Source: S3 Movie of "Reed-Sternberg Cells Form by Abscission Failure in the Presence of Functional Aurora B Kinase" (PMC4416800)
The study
Classical Hodgkin lymphoma cell lines contain many small cells with one nucleus and a minority of large cells with one or several nuclei (Hodgkin and Reed-Sternberg cells). The authors film living cells to ask how the large cells arise and what becomes of small cells that enter mitosis.

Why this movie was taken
It is one of a set of recordings that each follow a small mononucleated cell of the human KMH2 line from mitosis onwards, so that the different fates can be described and counted. The cells are untreated and carry no fluorescent marker; the image is differential interference contrast (DIC), a single grey panel in which relief reflects optical differences, not a label. Frames are 2.5 min apart; the printed clock (hours:minutes:seconds) runs from 00:00:00, the first frame after nuclear envelope breakdown, to 09:05:00. No scale bar is visible in the frames supplied. Neighbouring cells are partly in view.

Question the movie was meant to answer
What happens to this cell after nuclear envelope breakdown, and how do its shape and surface change over time?

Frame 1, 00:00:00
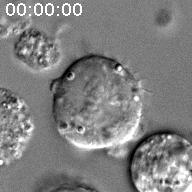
A small mononucleated KMH2 Hodgkin cell has just entered mitosis, at the point where its nuclear envelope has broken down and its chromosomes become open to capture by spindle microtubules. Normally kinetochores attach over the following tens of minutes, the spindle assembly checkpoint is satisfied, APC/C triggers sister separation, and an actomyosin ring cleaves the cell in two. The experiment asks whether this cell completes that sequence or departs from it: by arresting, dying in mitosis, slipping out undivided, or failing cytokinesis or re-fusing, routes that could leave a large or multinucleated cell.

The cell is nearly spherical with a taut, mostly smooth margin, as expected when cortical actomyosin tension and osmotic pressure round a mitotic cell. No nuclear boundary is visible, and the centre holds faint, irregular streaks that are probably condensed chromosomes not yet aligned, consistent with prometaphase; without a DNA marker this stays an inference. A few round, refractile bodies, probably lipid droplets or vesicles, lie toward the periphery. One small protrusion bulges from the cortex and fine processes extend from the opposite side, so the surface is not entirely quiet. Some neighbours look coarsely granular, and the smallest may be dying, though one frame cannot establish that.

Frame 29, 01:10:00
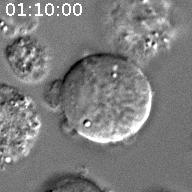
The cell stays undivided for the first 70 minutes of mitosis while its cortex is unstable almost from the start. A lobe carrying a refractile body bulges out by 2.5 minutes and the whole cell is drawn out by 5; broad lobes follow at 22, 42, 47 and 52 minutes, each at a new site and mostly withdrawn or reshaped by the next frame or two. The cell is nearly round at 01:10, with blebs on one flank. This fits pressure-driven blebbing, in which the cortex tears or the membrane detaches from it, cytoplasm flows in, and actomyosin probably rebuilds and retracts the bulge. Other cells complete such a cycle in about a minute (PMC4632591), so some blebs surely come and go between frames.

The indentations beside the lobes are one-sided and brief, so they do not establish a furrow. Smooth zones beside streaked ones, as at 00:30 and 00:35, may mark a spindle or organelle-poor cytoplasm, and a bright central ridge at 00:02 lasts one frame. Another KMH2 cell in this study shows an unmistakable plate, then two chromosome masses and a furrow within five minutes; none of that appears here. Winding streaks, clearest at 00:57, are probably condensed, scattered chromosomes. Checkpoint delay is plausible, though 70 minutes does not prove arrest. Apoptosis is an alternative, but the cell has not shrunk.

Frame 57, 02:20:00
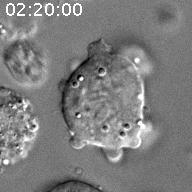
The cell is still in mitosis and undivided at 140 minutes, well past the roughly 20 to 60 minutes from envelope breakdown to anaphase common in other cultured human cells. This strengthens the case for delay, probably because unattached kinetochores keep the checkpoint active and APC/C inhibited. Short streaks, some lying parallel near the centre at 02:20, are probably condensed chromosomes; neither a clear plate, two separated masses nor a re-formed nucleus is visible.

The cortex alternates between failure and repair within minutes. Blebs at 01:22 give way to an elongated body at 01:30, round again by 01:35; a broad lobe makes the cell pear-shaped at 01:47 and is gone by 01:52; blebs rise on two flanks at 01:55. The body is nearly round at 02:05, then large lobes appear at three different sites at 02:10, 02:12 and 02:15 before it elongates with several blebs at 02:20. Recovered rounding without shrinkage argues against ongoing apoptotic breakdown. Anaphase polar blebbing is another possibility, but the blebs are not confined to two poles and no furrow forms. Refractile bodies are mostly peripheral but are rearranged in every frame, so cytoplasm is being stirred or the cell is turning.

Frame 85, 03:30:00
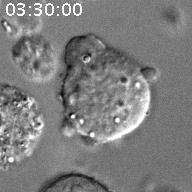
The cell remains undivided at 210 minutes, and its cortex keeps failing locally and recovering. It regains a nearly round body by 02:32, pushes out a smooth bleb at 02:42 and a wide lobe on another flank at 02:45 that is gone by 02:50. A pointed lobe follows at 02:55, the whole body is drawn out toward one side at 03:02, it is compact again by 03:07, then it blebs at several sites before another wide lobe distorts it at 03:30. A refractile body sits in that lobe, so cytoplasm and organelles have probably flowed in through a weakened cortex. Withdrawal of even the largest lobes within about five minutes implies that actomyosin still works and ATP is available, which argues against terminal collapse, as does the lack of shrinkage.

Winding streaks at 03:17 fit condensed, unaligned chromosomes. No re-formed nucleus is evident, although interphase KMH2 cells filmed the same way in this study show a clear nuclear outline with nucleoli, so prolonged checkpoint arrest remains likelier than slippage. Roundness itself is weak evidence for mitosis, because these lymphoid cells can be round in interphase too. The notch beside the latest lobe is not a convincing furrow, with no separated chromosome masses on either side.

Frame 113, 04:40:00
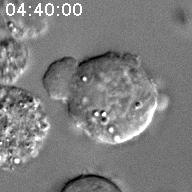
The cell is still undivided 280 minutes after envelope breakdown, and its cortex keeps repairing itself and failing at new sites. It withdraws most of the 03:30 lobe within 2.5 minutes, blebs again on that flank by 03:35, forms two large blebs on one side at 03:45 and is almost round by 03:52, with one bleb left. A large bleb follows at 03:55. Several small ones surround the cell at 04:05 and most are gone by 04:17; after another at 04:30, a large bleb stands on one flank by 04:40. Unlike the 03:30 lobe, this bleb is smooth and contains no visible refractile bodies. It is probably filled mainly with cytosol pushed through a local gap in the cortex, its base marking where intact cortex resumes.

Short, straight rods at 04:27 and 04:32 join the winding streaks of 00:57 and 03:17 as the best signs of condensed chromosomes, lying at varied angles with no plate or separated masses. They favour continued arrest over slippage. The bleb's notched base is not a furrow, since no chromosome mass lies within the bleb. In drug-arrested cells, slow cyclin B1 loss competes with building death signals (PMC3006339); neither outcome is visible here, and the cell body has not shrunk.

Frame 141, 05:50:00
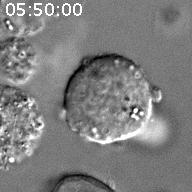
The cell stays undivided at 350 minutes, and its cortex can still contain each local failure. The 04:40 bleb persists, narrower, at 04:42; at 04:45 a large lobe stands on the opposite side and is gone by 04:47. A very large clear lobe then bulges at 04:57 on the flank that failed at 04:40 and has collapsed to a small bleb by 05:00. Blebs rise on two opposite flanks at 05:10, the cell is almost round and smooth by 05:15, and another large clear bleb at 05:37 is gone by 05:40, leaving smaller ones. Most failures are thus withdrawn within about five minutes. The changing sites suggest transient weak spots in a pressurised cortex; the return to one flank could be a spot that failed twice or chance, since the cell also turns. A bulge near the cell at 05:50 lies out of focus, so some blebs are only partly seen.

Winding streaks at 05:37 and 05:50 fit condensed, unaligned chromosomes, with no plate, furrow or re-formed nucleus, so arrest remains likelier than slippage. Refractile bodies spread across the cell, then from 05:25 many gather toward one flank, probably through cytoplasmic flow or cell rotation. The body has not shrunk; the coarser interior at 05:50 is probably a focus effect.

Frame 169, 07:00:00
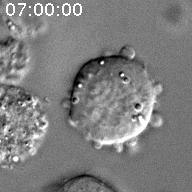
The cell is still undivided at 420 minutes, and its cortex goes on failing and recovering much as before. Between smaller blebs, a large bleb about 0.4 of the body's diameter bulges at 06:15 and is gone by 06:17; a broad-based lobe at 06:22 is gone by 06:25; a dome carrying refractile bodies at 06:45 has sunk back by 06:47; and a wide lobe at 06:52 is replaced by small blebs by 06:55. At 07:00 many small blebs ring much of the cell. Their size matches earlier failures, as at 04:40, so the cortex has neither clearly stiffened nor lost its ability to reseal within about five minutes.

The body keeps its diameter and has not fragmented, which argues against apoptotic contraction so far. Refractile bodies line one flank at 06:25, then spread around the periphery, leaving the centre clear, as a spindle and chromosomes, or a nucleus, might.

From 06:25 to 06:30 several streaks lie parallel across the middle and briefly resemble a loose band, perhaps chromosomes partly aligned or seen edge-on. The band is not sustained, and no separation or furrow follows. Streaks are less distinct at 07:00, but their clarity varies between frames. Arrest remains likelier; slippage cannot be excluded, although no nuclear outline appears.

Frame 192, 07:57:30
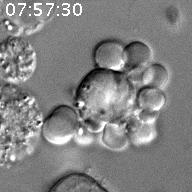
The cell is now very probably dying by apoptosis without having divided, about eight hours after envelope breakdown. Until 07:40 its cortex still reseals: larger blebs at 07:07, 07:22 and 07:30 are withdrawn within minutes, and the oval shape at 07:37 is rounder again by 07:40, with no furrow or separated chromosome masses to suggest anaphase. At 07:42 the cell is drawn out with big lobes at both ends, and by 07:47 blebs erupt on all sides. At 07:52 two giant clear blebs, one more than half the width of the former cell, dwarf the rest; five minutes later about ten smooth spheres surround a body shrunk to roughly two-thirds of its former diameter. The body had kept its size throughout the earlier blebbing, so this contraction marks the switch to death.

In other apoptotic cells, caspases cleave ROCK1, driving the forceful contraction that makes blebs (PMC8087448). Prolonged arrest probably led here, perhaps through loss of survival proteins such as Mcl-1. Refractile bodies crowd one side of the condensed core while the spheres look clear. A small free vesicle lies near the cell at 07:40 and 07:42, but its origin is not seen. Death directly from mitosis is likeliest, but without a DNA marker, slippage shortly beforehand cannot be excluded.

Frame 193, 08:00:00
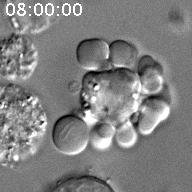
The dying cell keeps reshaping its blebs but no longer visibly shrinks. Over these 2.5 minutes the body stays about the same size while its rounded outline turns angular, with flattened or slightly concave sides between bleb bases. Residual actomyosin contraction probably pulls unevenly on this cortex, although pressure from neighbouring blebs could also deform it.

Most blebs are still recognisable at the same places after 2.5 minutes, but one interval is too short to say that they no longer retract. One has become teardrop-shaped, tapering toward the body, and an elongated lobe now occupies a flank that held several rounded blebs. Those blebs may have merged, but rotation or overlap could give the same view. The largest sphere sits against the body with no clear neck, so its detachment remains unproven.

Smooth, sharply bounded blebs suggest that membranes still hold, arguing against widespread lysis. Refractile bodies remain mostly along one side of the core, and no distinct chromosomes or nuclear fragments are resolved.

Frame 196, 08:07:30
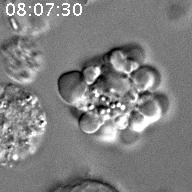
The dying cell is still blebbing vigorously, and its core shows two zones. Refractile bodies, probably lipid droplets or vesicles, already lay along one side of the core at 08:00; from 08:02 to 08:07 they form a dense group next to a smooth, rounded domain on the opposite side. Contraction and loss of cytoplasm to the blebs probably crowd these organelles together. The smooth domain could be compacted chromatin or a large bleb lying over the core; no DNA marker tests this, and rotation could also contribute.

Blebs change number, shape and position every 2.5 minutes, so some are probably still growing, shrinking or merging, driven by residual actomyosin contraction. By 08:07 the whole cluster is more compact and smaller, irregular blebs crowd over the core. The body may have contracted further, but overlap and a focal shift obscure its edge. One large bleb now joins the granular core across a broad base. The blebs remain sharply bounded where in focus, arguing against widespread lysis, and none has clearly separated.

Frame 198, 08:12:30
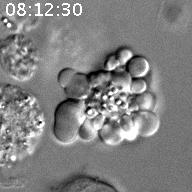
The dying cell is still actively blebbing, and more of its visible volume now lies in blebs around a small, crowded core. At 08:10 rounded blebs surround the core; by 08:12 a large, smooth, elongated bleb occupies the flank facing the big granular neighbour. It may have grown as contraction drove cytosol outward, or formed by merging of blebs, but an out-of-focus lobe already lay near there, so rotation or a focal shift could also have brought it into view. Such rapid remodelling suggests that some actomyosin contractility remains.

Refractile bodies now spread through the core while most blebs stay clear, probably because organelles are retained in the dense remnant as fluid cytosol escapes. The two zones I described at 08:07 do not persist, so the smooth domain may have been an overlying bleb rather than compacted chromatin. A short chain of blebs projects from one corner, but still touches the cluster, so detachment is unproven. Sharp bleb margins still argue against widespread lysis.

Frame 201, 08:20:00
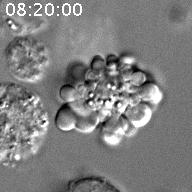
The dying cell continues its apoptotic blebbing, and its surface now breaks up into more, smaller blebs around the core. The large bleb facing the granular neighbour stays broad at 08:15, is notched into unequal lobes by 08:17, and has given way to two adjoining rounded lobes by 08:20. Its membrane may be constricting where some actomyosin cortex remains or has re-formed, although two overlapping blebs turning into view would look similar. Remodelling at this pace suggests that the cell still has some ATP, whereas passive swelling alone would more likely enlarge blebs steadily.

The chain of blebs at the corner is drawn back into the rosette by 08:15, by retraction or rotation, and is not seen to break off. Refractile bodies remain in the core but lie more loosely by 08:20, while small blebs crowd its edge and hide its true size. The blebs that are in focus keep sharp outlines, so widespread lysis is still not evident, and no chromatin fragments can be identified.

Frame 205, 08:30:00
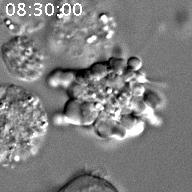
The dying cell shifts from rounded blebbing toward elongated protrusions, perhaps the start of the stage at which apoptotic cells break into bodies. The two adjoining lobes facing the large granular neighbour give way to one broad bleb by 08:22, so the notching at 08:20 was reversible or a matter of viewing angle, not the start of pinching off. The surface stays a compact rosette until 08:25. By 08:27 long lobes extend from two flanks, and by 08:30 a knobbed lobe reaches toward the small neighbour while a fine process, first hinted at 08:27, trails from the opposite side.

Other apoptotic cells extend thin apoptopodia that help separate apoptotic bodies; the fine process could be one, or a retraction fibre left as membrane withdraws. Continued reshaping within 2.5 minutes suggests the cytoskeleton still works. Refractile bodies remain mainly in the core but look less distinct, partly through focus. Bleb margins still look intact, and no fragment has clearly detached.

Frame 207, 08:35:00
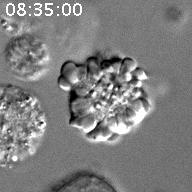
The dying cell pulls its long protrusions back in, so the elongation at 08:27 to 08:30 was reversible. By 08:32 the lobes and fine process are gone and rounded blebs again ring the core. Retraction this fast probably needs working actomyosin, although rotation could hide some lobes. An out-of-focus sphere beside the cluster at 08:32 is no longer distinct at 08:35, when in-focus blebs stand on that flank; it may be one of them, so detachment remains unproven. A fainter blurred body lies off the opposite flank at 08:35.

By 08:35 many blebs have become petal-like, with straight sides, radial creases and one pointed corner, while two toward the small neighbour stay round. Their membranes are probably being pulled inward by contraction or pressed together, or slackening as pressure falls. Refractile bodies remain crowded in the core, with most blebs clear. The blebs' sharp edges still argue against widespread lysis, and no chromatin fragments can be identified.

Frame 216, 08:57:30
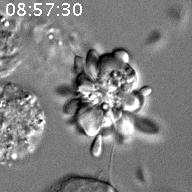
The dying cell now begins to disassemble, replacing rounded blebs with stalked protrusions. Knobbed lobes project from two flanks at 08:37, and a stalk with a dark, swollen tip stands off another side at 08:40. The cluster is compact again at 08:42, then opens into separate lobes by 08:45. Slender extensions appear by 08:50, and by 08:55 thin stalks with swollen ends point in several directions, the longest toward the large smooth neighbour and a shorter one toward the granular side. In apoptotic T lymphocytes, string-like apoptopodia form after blebbing begins and help separate blebs into bodies (PMC4490561); these stalks resemble them, and the reversed elongation at 08:30 may have been an early attempt.

At 08:57 the long thread remains, but its swollen end is no longer visible; it may have broken off or left the focal plane. A blurred body moves progressively outward between 08:45 and 08:57, from about 0.6 to 0.9 of the former cell diameter from the core, the best evidence yet for detachment, although an out-of-focus tether could remain. Refractile bodies stay mainly in the core, many within one rounded domain from 08:50, so the clear protrusions probably carry mostly cytosol. Sharp margins still argue against widespread lysis.

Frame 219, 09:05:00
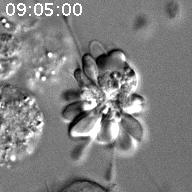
The dying cell ends the recording breaking up through thin, stalked extensions rather than dividing. One apoptopodium-like thread, with a swollen tip clear at 09:00 and 09:02, lengthens outward past the hazy granular neighbours until 09:05. Another, running past the smooth neighbour, carries a swollen tip at 09:00 that leaves view by 09:02. That tip may be the blurred body seen near there at 08:57, which shows that bodies looking free can still be tethered. The blurred body that left the cell from 08:45 keeps moving outward until 09:02, with no visible tether, so it may be detached. A second blurred spot farther out is not a product of this death, because it has been there since the first frame.

Many blebs become clear, elongated petals, while one pointed lobe shortens or turns, so remodelling is still uneven. In other apoptotic cells, cytoskeletal forces and membrane trafficking shape such threads; neither is tested here. Refractile granules occupy two rounded core domains by 09:05, possibly early core fragmentation. Sharp margins argue against widespread lysis.

Overall, the cell spent nearly eight hours undivided, with reversible blebbing, then died, most likely directly from mitosis; it did not become a multinucleated cell.

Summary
Mitotic cells stay round because a contractile actomyosin cortex resists internal pressure, while the spindle assembly checkpoint delays anaphase until chromosomes attach. This KMH2 cell enters mitosis at 00:00 and remains undivided for nearly eight hours, with streaks that are probably condensed, scattered chromosomes and no lasting plate or furrow. Checkpoint arrest is therefore likely, though unproven without a DNA marker. From 00:02 its cortex repeatedly gives way, making blebs and large lobes at changing sites that mostly retract within about five minutes, as with the lobes at 00:22, 02:45 and 04:57. Large blebs still form and retract at 06:15, 06:52 and 07:22, while the body keeps its diameter.

Between 07:42 and 07:57 this balance fails. Giant blebs erupt and the body shrinks to about two-thirds of its former diameter amid many coexisting blebs, very probably apoptosis. The blebs then keep remodelling around a granular core, so some contractility probably persists. Lobes reach out and retract at 08:27 to 08:32, stalked extensions resembling apoptopodia appear from about 08:37, and by 09:05 the cell is a rosette of clear petals with long threads, apparently starting to break up.

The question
The movie answers the shape and surface part clearly: the cell stays undivided with reversible blebbing (00:02 to 07:40), contracts and blebs all over (07:47 to 08:00), then forms stalks, petals and threads (08:37 to 09:05). It shows no division at any point, whereas a dividing KMH2 cell in this study separates its chromosomes and forms a furrow within five minutes. This cell produced neither daughters nor a viable multinucleated cell.

The fate is answered only partly in mechanism. Death directly from mitosis is the likeliest reading, supported by streaks and rods at 00:57, 03:17 and 04:27 and by the absence of a re-formed nucleus, which interphase KMH2 cells show plainly. Slippage shortly before death cannot be excluded, because the streaks vary in clarity between frames. Complete detachment of apoptotic bodies is also unproven. One cell cannot show how common this fate is.

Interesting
First, the cell survives hours of large blebs before dying. Its cortex may be weak or overcontractile while repair still works. I am confident of the reversibility, not of the cause. Imaging LifeAct and myosin light chain, at intervals of seconds and with low-dose ROCK or myosin inhibition, would show whether cortical tension drives the blebs and whether blebbing affects survival.

Second, the collapse is abrupt: blebbing shows no obvious decline or build-up and the body does not shrink before about 07:40, then contraction takes some 15 minutes. This fits a threshold switch such as caspase activation rather than gradual cortical wear. Confidence is moderate for the timing, low for the cause. A caspase-3 reporter with H2B and cyclin B1 markers, across many cells, would time the switch and separate arrest from slippage.

Third, most blebs and petals look clear while refractile granules stay in the core, and thin threads carry swollen tips. Organelles may be sorted away from future apoptotic bodies. The pattern is fairly clear, but the contents are unknown. Three-dimensional imaging with lipid, mitochondrial, DNA and membrane markers would test sorting and detachment.

